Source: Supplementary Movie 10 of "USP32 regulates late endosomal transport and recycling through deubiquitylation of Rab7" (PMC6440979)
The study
The authors deplete USP32, an enzyme that removes ubiquitin from proteins, in cultured human cells and examine endosomes and the small GTPase Rab7, which sits on late endosomes.

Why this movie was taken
It is the USP32 knockdown condition (siRNA siUSP32_2) of a live-imaging set; a matching control-siRNA movie exists but is not shown here. The cells are MelJuSo human melanoma cells stably expressing GFP-Rab7 (green, marks Rab7-positive endosomes) and labelled with Lysotracker DeepRed (magenta, marks acidified compartments); overlap looks white. Single panel, live confocal imaging, 5 s per frame, 50 frames, about 4 min in total; no clock is printed. Scale bar 10 µm. White dashed lines outline cell boundaries and nuclei; they were drawn from the first frame and do not follow later movement. Not every cell in the field is outlined.

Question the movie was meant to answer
How are GFP-Rab7-positive endosomes distributed in cells depleted of USP32, and how do they move over time?

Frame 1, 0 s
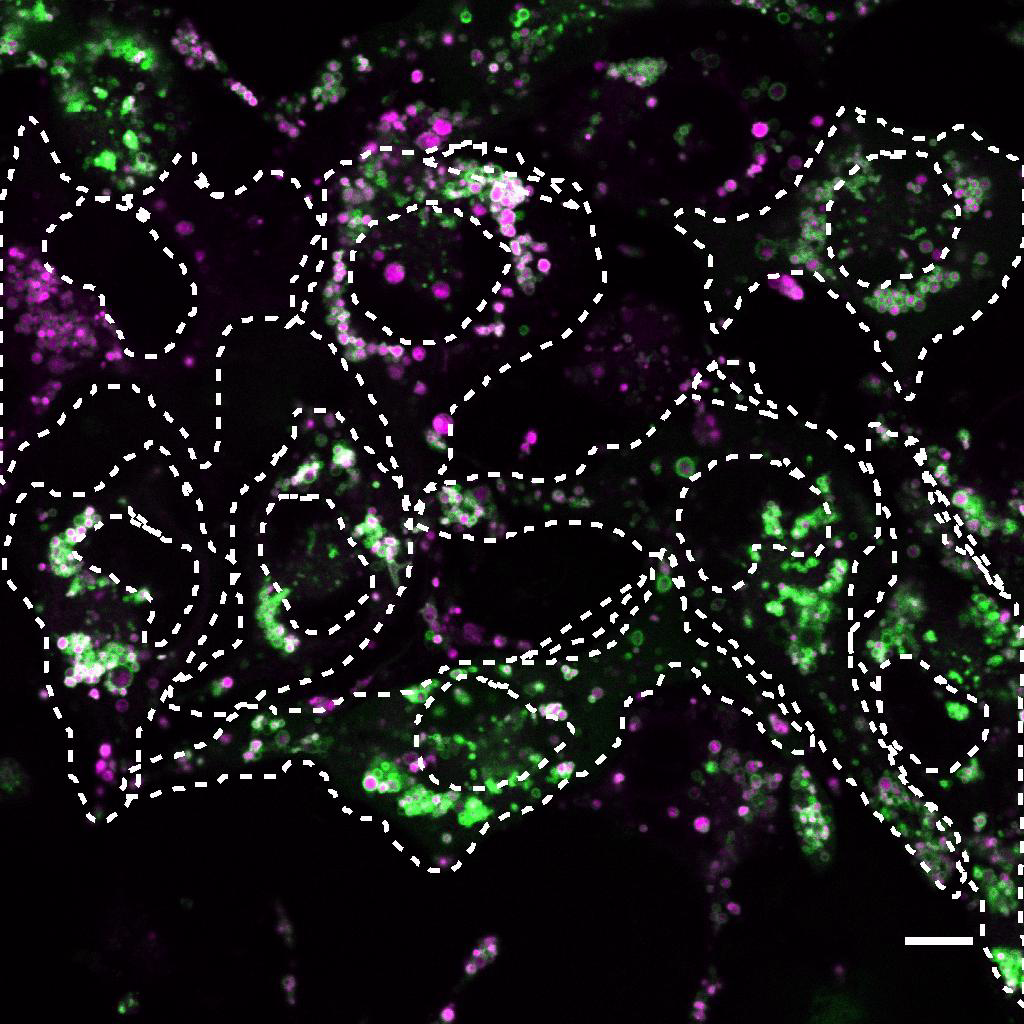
These melanoma cells carry late endosomes and lysosomes, the compartments that receive endocytosed cargo and degrade it. Rab7, when GTP-bound, sits on their membrane and recruits effectors: from other work, RILP brings in dynein for travel toward the nucleus, ORP1L permits or blocks that step according to cholesterol (PMC4906411), and FYCO1 links Rab7 to kinesin for travel outward. Inactive Rab7 can be extracted to the cytosol. Ubiquitin on Rab7 or its partners could shift this balance, so depleting USP32 tests whether deubiquitylation helps set where these organelles sit and how they move.

At this moment, most Rab7-positive cells hold their endosomes in dense clusters beside or around the nucleus, with fewer vesicles scattered toward the edges and in narrow extensions. Many larger vesicles show GFP-Rab7 as a rim around a Lysotracker-filled lumen, so those compartments are still acidified. Other clusters are rich in Rab7 but poor in Lysotracker, perhaps less acidic or less mature. Some cells show Lysotracker with little GFP, probably because they express little reporter. Faint haze in a few cells suggests a cytosolic Rab7 pool. Vesicles within the nuclear outlines probably lie above or below the nucleus.

Perinuclear crowding alone is not a sign of USP32 loss: in the study's control movie, Rab7 endosomes also sit beside the nucleus, usually in one dense patch. Here they lie more often in separate clumps and arcs of distinct ringed vesicles. One frame cannot reveal motility.

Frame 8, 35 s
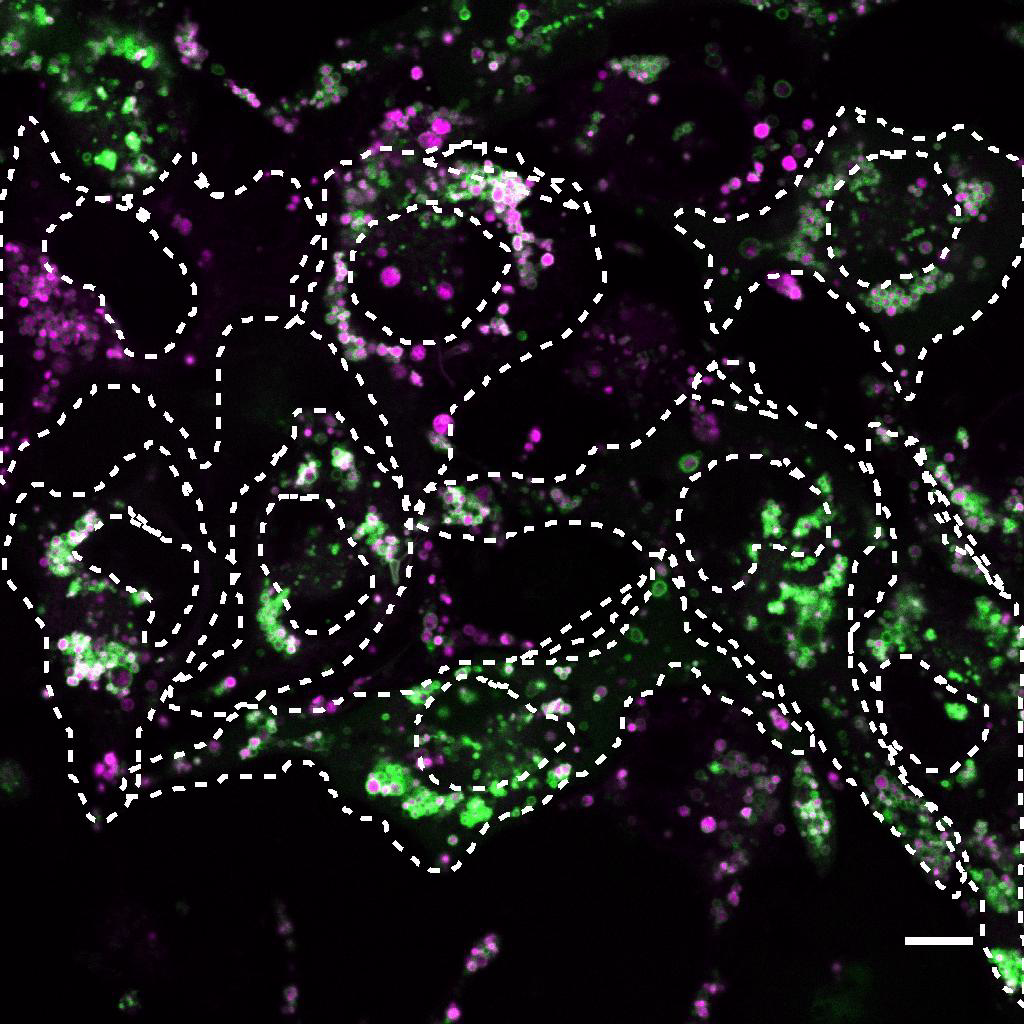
The late endosomes now split into two behaviours: the clusters beside the nuclei hold almost the same outline for 35 s, while scattered vesicles nearer the cell edges change position. Members of the clusters mostly shift by about a vesicle diameter or less, as expected if they are tethered to one another or crowded, or if opposing motors balance; these frames cannot separate those causes.

The clearest move is in an unoutlined cell, where an acidified, Rab7-poor vesicle leaves a short row beside what is probably the nucleus. It travels about 3.5 µm between 5 and 20 s, at up to 0.35 µm/s, and settles beside another acidified vesicle about 4 µm from its start, closer to the cell edge. It stays in view in every frame, so this is real travel. The start-and-stop pattern suggests a motor-driven outward run along a microtubule. Large Rab7-ringed vesicles elsewhere only jostle.

USP32-depleted cells therefore still keep some vesicles mobile and acidified. No cluster visibly disperses or grows, so its arrangement is stable on this timescale; whether motility is reduced has to be judged against the control.

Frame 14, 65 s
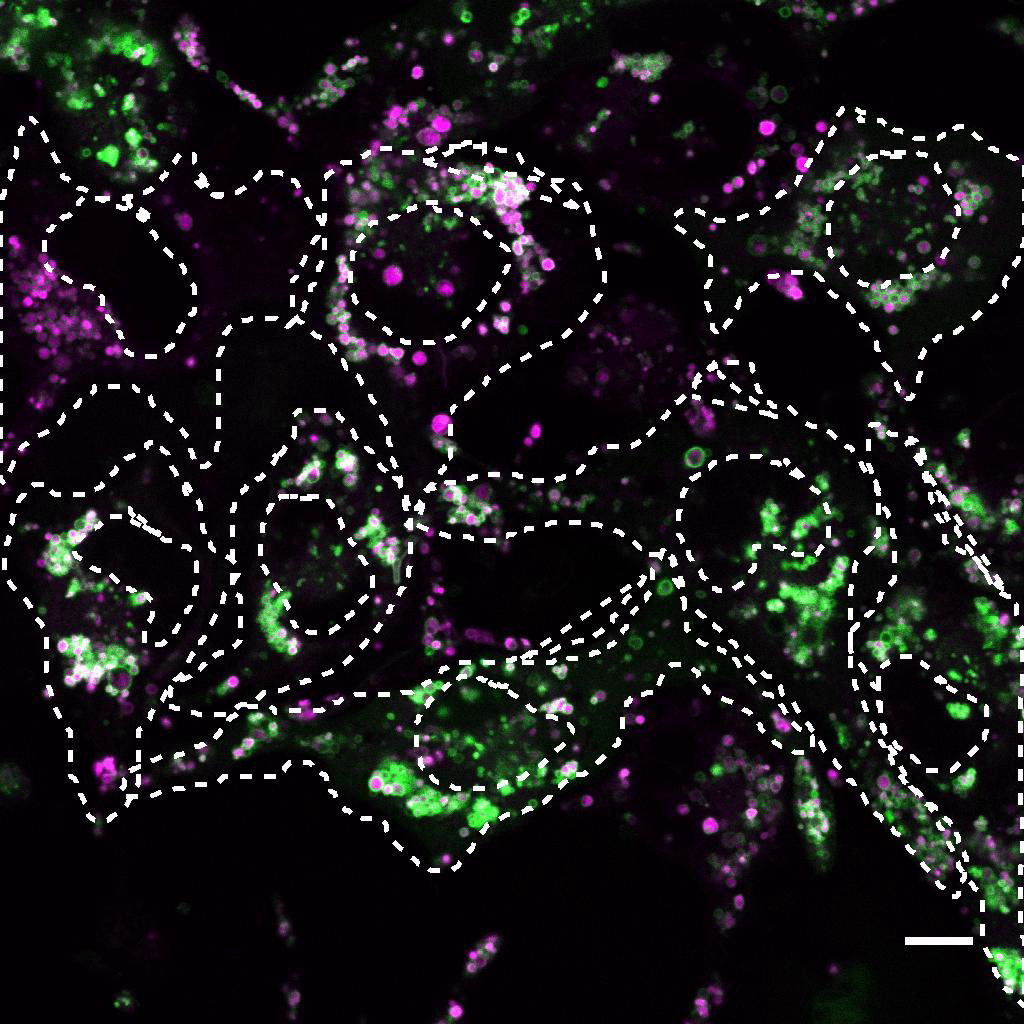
The late endosomes keep the same two-part organisation, and the mobile vesicles mostly creep rather than run. The clearest traffic is in the acidified, Rab7-poor row beside the Rab7-rich cell with the lower crescent. One vesicle moves about 3 µm toward the small group at the end of the row, while a doublet moves about 2 µm the other way and passes it near 40-45 s. Passing in opposite directions at roughly 0.1 µm/s argues against bulk flow and suggests motors of both polarities on nearby tracks. In other cells, motor-driven runs often approach 1 µm/s, so these vesicles are probably often paused, tethered or pulled back and forth, although 5 s sampling could hide brief excursions.

Most perinuclear clusters hold their positions while members rearrange slightly. The lower crescent has slid about 1 µm since the start, and the vesicles overlying its nucleus have slid with it, so the perinuclear region may be shifting as one piece.

A large Rab7-ringed vesicle beside a nucleus becomes crisper and carries a small Rab7-positive bud or attached vesicle on its rim; a focal shift may have helped reveal it. Rab7 rims persist around Lysotracker-positive lumens, showing no obvious Rab7 release or loss of acidity.

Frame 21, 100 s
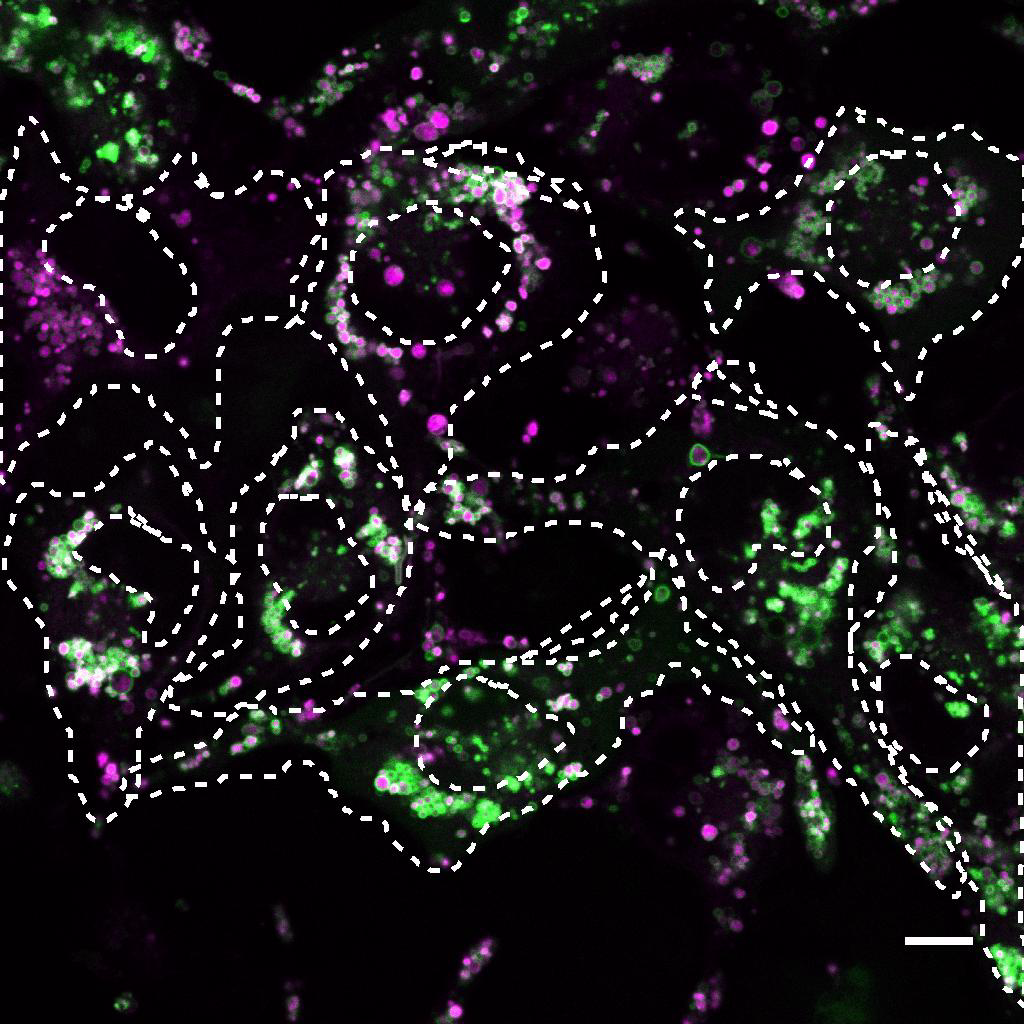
The late endosomes remain largely confined, but a large Rab7-ringed vesicle beside a nucleus now deforms its membrane. Its rim carries a small bud from 70 s, turns angular by 95 s, and at 100 s has a thin Rab7-positive tubule about 2 µm long. That is what pulling on the endosomal membrane, probably by a motor or by sorting coats, would produce; no cargo is labelled and no scission is seen.

In most cells with perinuclear clusters, vesicles keep the same neighbours for the full 35 s, which favours crowding or tethering over free diffusion. The lower crescent slides a further 1 µm with its members in order, and the vesicles over the nucleus slide with it while one at the cell margin stays fixed. Movement of the nucleus and its surroundings explains this better than vesicle transport.

Motion persists outside the clusters. The acidified vesicle travelling down the row beside that cell covers about 4 µm more and joins the small group by about 90 s. Others shift by 1-3 µm.

One lateral cluster keeps a faint, straight, Rab7-positive process about 4 µm long, possibly another tubule. Rab7 rims and Lysotracker-filled lumens persist, so USP32-depleted cells retain acidified endosomes.

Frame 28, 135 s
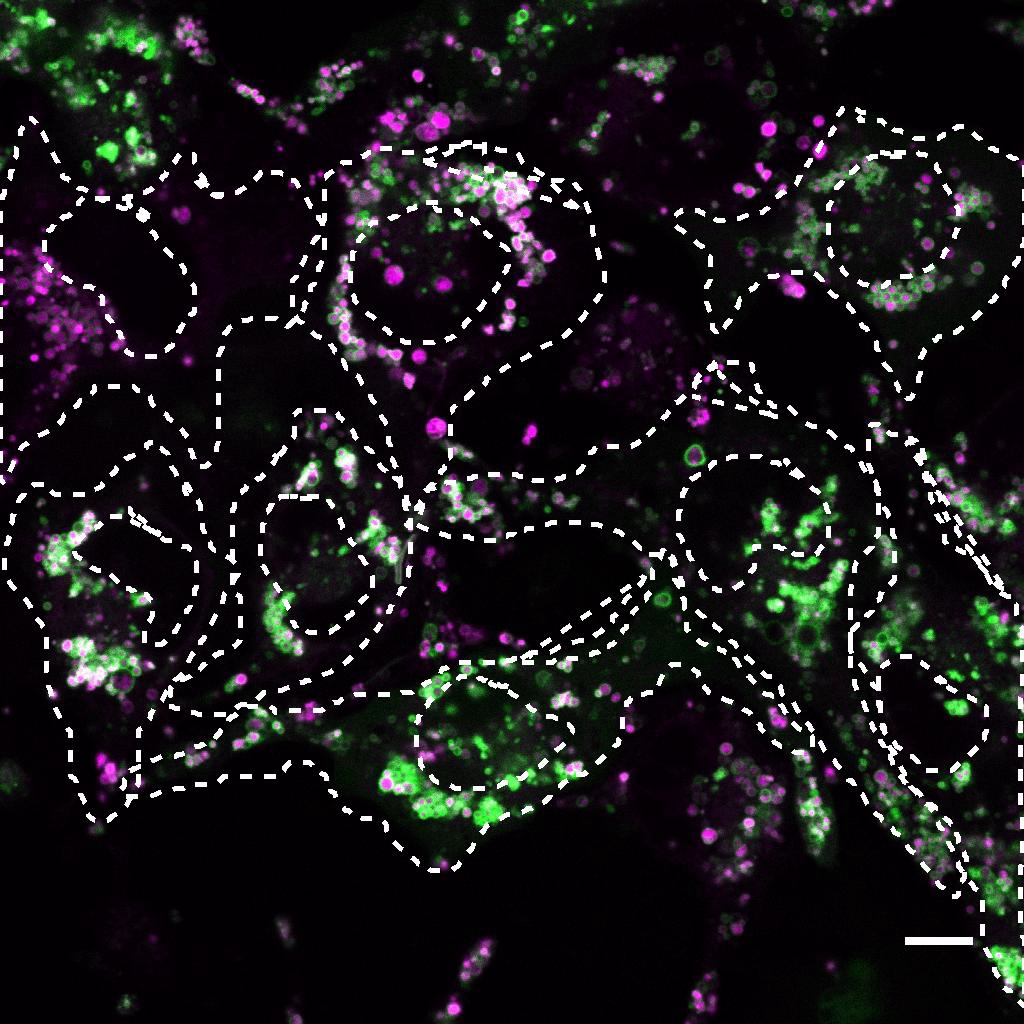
The late endosomes stay confined, and small local moves do not add up to redistribution. The Rab7 tubule on the large ringed vesicle beside the nucleus is gone at 105 s, leaving a stub that looks like a small bud until about 130 s, and at 135 s only a pointed corner of the rim. The tubule may have retracted, swung out of focus or broken off; no released carrier can be followed, so scission is not shown.

In the outlined cell whose vesicles ring its nucleus, an acidified vesicle on the outer side creeps by only about 1 µm while the rest of the arc keeps its place. The lower crescent slides about 0.5 µm more, reaching roughly 2.5 µm since the start, still as one piece.

Acidified, Rab7-poor vesicles in the unoutlined upper cell change their spacing and neighbours over 1-3 µm, so motion continues outside the clusters. A small group near a cell junction looks more compact, through gathering or a focal change.

The process beside the lateral cluster stays straight and in place. Its Rab7 signal and paired parallel edges fit a hollow endosomal tubule. Persistence does not rule that out: in another movie of USP32-depleted cells from this study, a straight Rab7 tubule lasts for minutes. A fold at the cell edge remains possible.

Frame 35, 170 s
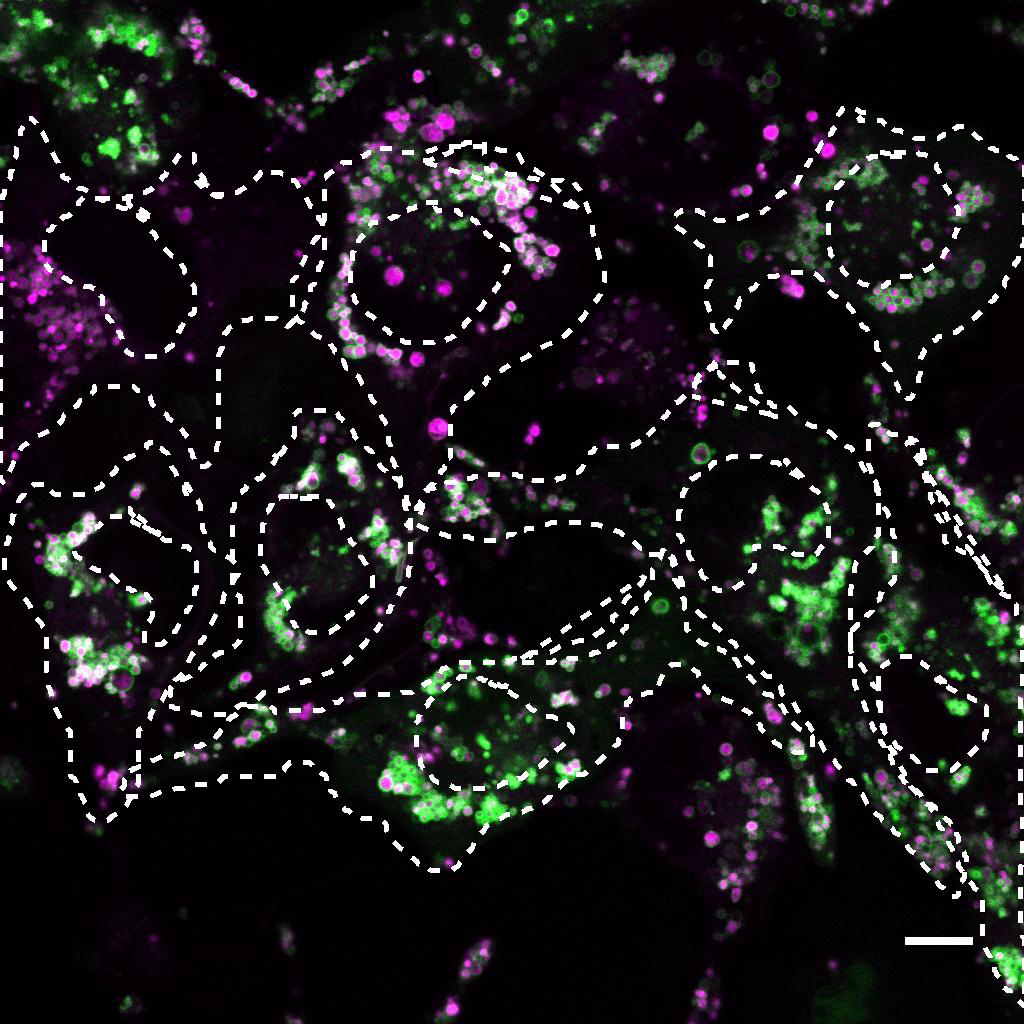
The late endosomes can regroup and reshape locally without leaving their territory. The large Rab7-ringed vesicle beside the nucleus sends out a second tubule: a short spike at 155 s, about 2 µm long at 165 s, and drawn back to a stub by 170 s. Extending twice from the same side without a visible carrier leaving fits repeated pulling on one membrane site followed by recoil. Scission between frames cannot be excluded.

The acidified group near the cell junction that looked compact at 135 s loosens into a short string about 5-6 µm long, mostly after 150 s. This reversal suggests its members are only loosely associated and may be pulled apart along a shared track, although vesicles entering the focal plane could lengthen the string.

In the cell whose vesicles ring its nucleus, the outer end of the arc bunches into a tighter knot within about 2 µm of its earlier position, while the rest holds. One acidified vesicle below the arc vanishes between 150 and 160 s, probably by leaving the focal plane or rejoining its neighbours; no fusion is visible.

The bodies of the large Rab7-ringed vesicles creep only about 1 µm and keep their rims. Transport forces therefore probably still act on these organelles, but yield little net displacement.

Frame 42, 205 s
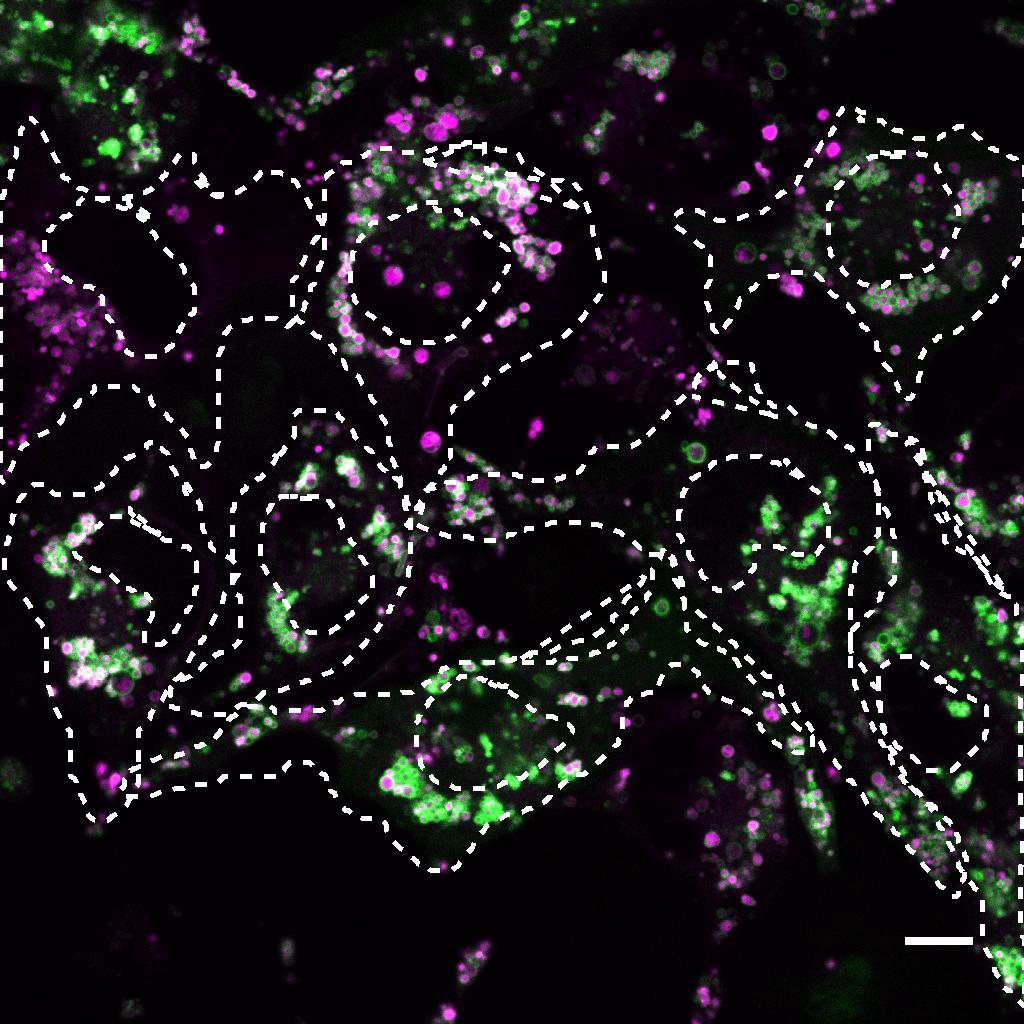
The late endosomes and lysosomes still move in short steps separated by pauses. The clearest case is a large, acidified, Rab7-poor vesicle lying below the cell whose vesicles ring its nucleus: it stays put until about 180 s, shifts roughly 2 µm by 195 s, then stops again. That averages about 0.15 µm/s, so it is probably a brief motor pull against drag or tethers, or a tug-of-war that one side wins for a moment. Slow drift of the surrounding cytoplasm is less likely, because the neighbouring clusters and the paired acidified vesicles nearby barely move. In the acidified row beside the Rab7-rich cell with the lower crescent, an upper vesicle closes about 2 µm on its neighbours.

Near the cell junction, the acidified string partly shortens again while the lower group stays in place, which fits loose association, although vesicles leaving focus could also shorten it.

The large Rab7-ringed vesicle beside the nucleus has lost its stub by 175 s, then carries one or two small ring-like buds on the opposite side from about 185 s. Its membrane still buds or holds small vesicles, and none is seen to leave.

The perinuclear clusters and crescents keep their Rab7 coat, acidified lumens and position, so these small steps still bring no large net transport inward or outward.

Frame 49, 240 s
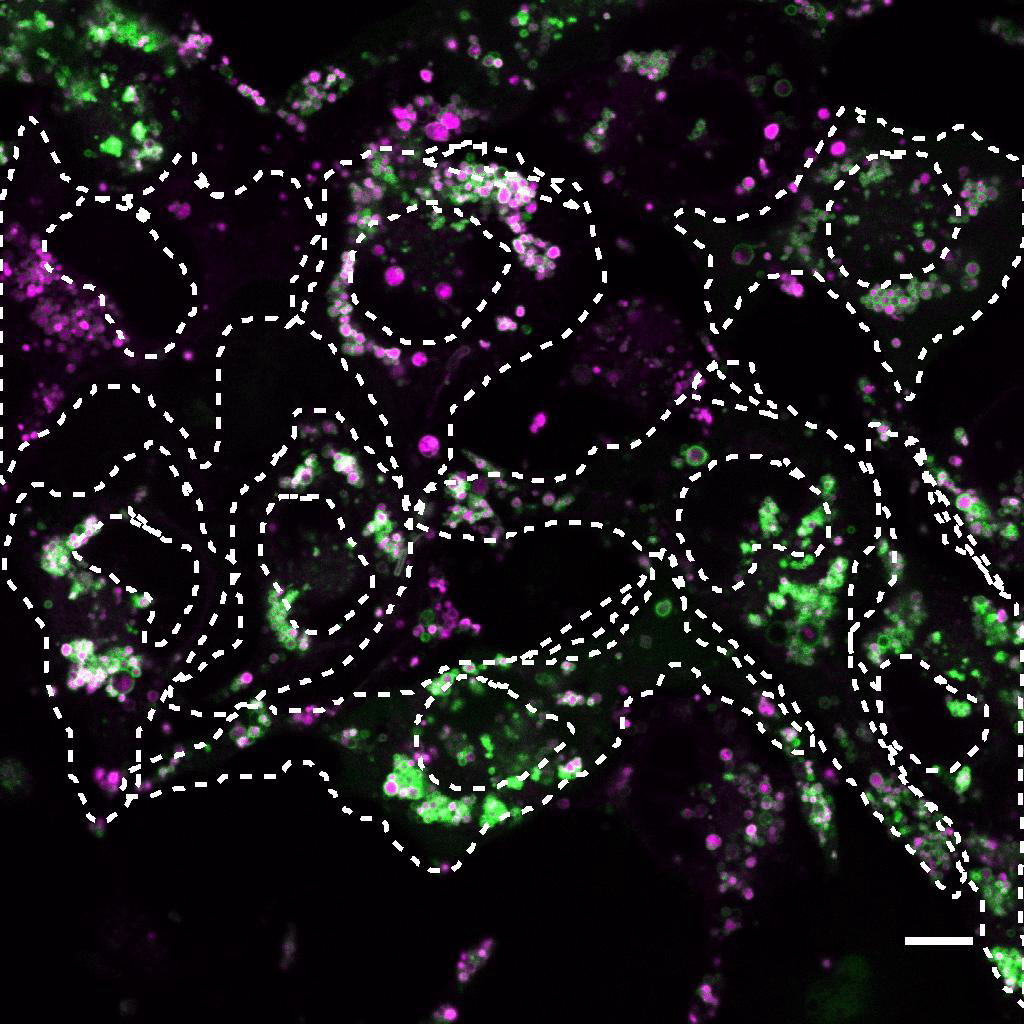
Most late endosomes and lysosomes remain anchored near the nuclei, but one acidified, Rab7-poor group has gathered. Beside the Rab7-rich cell with the lower crescent, a pair trailing this group starts moving after about 215 s and closes roughly 2-3 µm on it by 240 s, mostly before 230 s. Upper members of the row have also bunched, so the group's spread falls from about 7 µm at 135 s to 5 µm. Convergence from two sides suggests pulls toward a common point, perhaps dynein-driven, followed by capture or crowding; no fusion is visible.

The large Rab7-ringed vesicle beside the nucleus keeps one or two small ring-like buds on its rim, and a smaller Rab7- and Lysotracker-positive vesicle is pressed against it at 215 s and remains close by. That could be tethering before fusion or exchange, but the two outlines stay separate.

The vesicle that stepped below the ringed nucleus at 180-195 s has stayed within about 1 µm, supporting run-and-pause motion.

Across four minutes, these USP32-depleted cells keep acidified, Rab7-coated clusters with little net transport in or out, this gathering group and the sliding lower crescent being the exceptions. Opposing motors, tethering or crowding could each explain the general confinement.

